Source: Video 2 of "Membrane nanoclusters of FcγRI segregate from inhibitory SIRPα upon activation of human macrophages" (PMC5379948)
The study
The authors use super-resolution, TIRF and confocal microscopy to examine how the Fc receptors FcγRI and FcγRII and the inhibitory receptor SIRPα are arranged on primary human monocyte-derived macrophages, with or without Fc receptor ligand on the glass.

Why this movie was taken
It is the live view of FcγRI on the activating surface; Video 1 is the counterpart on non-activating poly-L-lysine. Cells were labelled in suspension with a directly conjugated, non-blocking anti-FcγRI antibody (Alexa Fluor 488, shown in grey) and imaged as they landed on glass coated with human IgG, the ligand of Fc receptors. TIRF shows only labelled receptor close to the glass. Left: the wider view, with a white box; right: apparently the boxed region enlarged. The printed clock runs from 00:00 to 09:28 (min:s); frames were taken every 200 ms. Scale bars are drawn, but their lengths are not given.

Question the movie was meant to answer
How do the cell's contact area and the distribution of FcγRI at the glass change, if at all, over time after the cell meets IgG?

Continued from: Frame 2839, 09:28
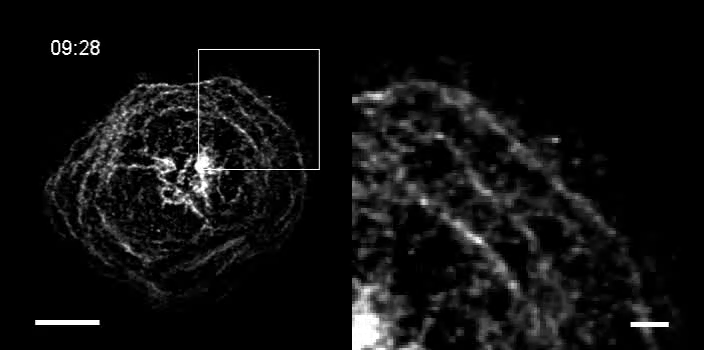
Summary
FcγRI on the macrophage can bind the IgG coating; in other work this signals through Src-family kinases, Syk and actin to spread membrane over the target. Because glass cannot be engulfed, this cell probably performs frustrated phagocytosis.

From a small, lobed footprint at 00:00, its contact grows between three- and fourfold in area by 01:12 as lobes merge. It then advances in local steps, with different sectors moving at partly different times. In the boxed region, a first FcγRI-rich rim forms at about 01:00-01:23, a second front by 01:52-02:11 and a third by about 03:09-03:24. All three rims sharpen after their fronts stall, and the older rims stay behind as membrane passes them. Most growth is over by about 04:22; the contact gains only about 4% more by 06:46, reaching about three times its starting width, and holds until 09:28.

The central FcγRI ridges largely persist. Receptor probably binds IgG at each stalled edge, or folds become pinned there; actin and signalling were not imaged. Contact-wide dimming near 04:10 and 07:18, and sudden brightening near 02:12, 04:22, 06:55 and 09:24, were probably technical.

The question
The movie answers this partly. The change in contact area is clear: growth is fast, then stepwise, then reaches a plateau, as the frames at 00:00, 02:12, 04:22, 06:46 and 09:28 show.

FcγRI's visible pattern also changes, from a compact mesh at 00:00 to central ridges, scattered puncta and two nested boxed rims by 02:12, and three by 03:24. Similar arcs lie along other flanks. The rims stay in place through 09:28, with no visible inward movement.

What the pattern means is less clear. TIRF brightness combines receptor density with closeness to the glass, so the rims may be gathered FcγRI or folded membrane. In the poly-L-lysine movie (Video 1), the contact grows only about 1.6-fold by 03:24, against roughly sevenfold here, and its mottled FcγRI shows no nested rims. This fits an effect of IgG, but one cell on each surface cannot establish it.

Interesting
1. Former edges persist as fixed, nested FcγRI rims (02:12-09:28). On IgG that is mobile in a lipid bilayer, receptor complexes instead travel to the cell centre (PMC4789268), so ligand fixed to the glass may hold them here; a pinned fold is the alternative. I am confident of the rims, but unsure of their cause. Imaging FcγRI with a uniform membrane dye and an actin reporter would separate density from folding; photobleaching a rim would test receptor exchange, and mobile IgG would test anchorage.

2. Sectors advance at partly different times, notably between 02:36 and 03:24, so protrusion may be controlled locally, by actin bursts or uneven membrane reserve. I am fairly confident of the timing, but the mechanism is a guess. Syk or Arp2/3 inhibition, actin imaging and local IgG patterning would test it.

3. A thin strand between the first rim and the centre persists from about 01:00, then fades gradually after 07:34 to a bare trace by 09:22, while the adjacent rim persists. A slender fold may flatten or lift, whereas the rim is held more firmly. My confidence is moderate, because the strand is near the detection limit. Simultaneous TIRF and interference reflection microscopy with a membrane marker would test it.

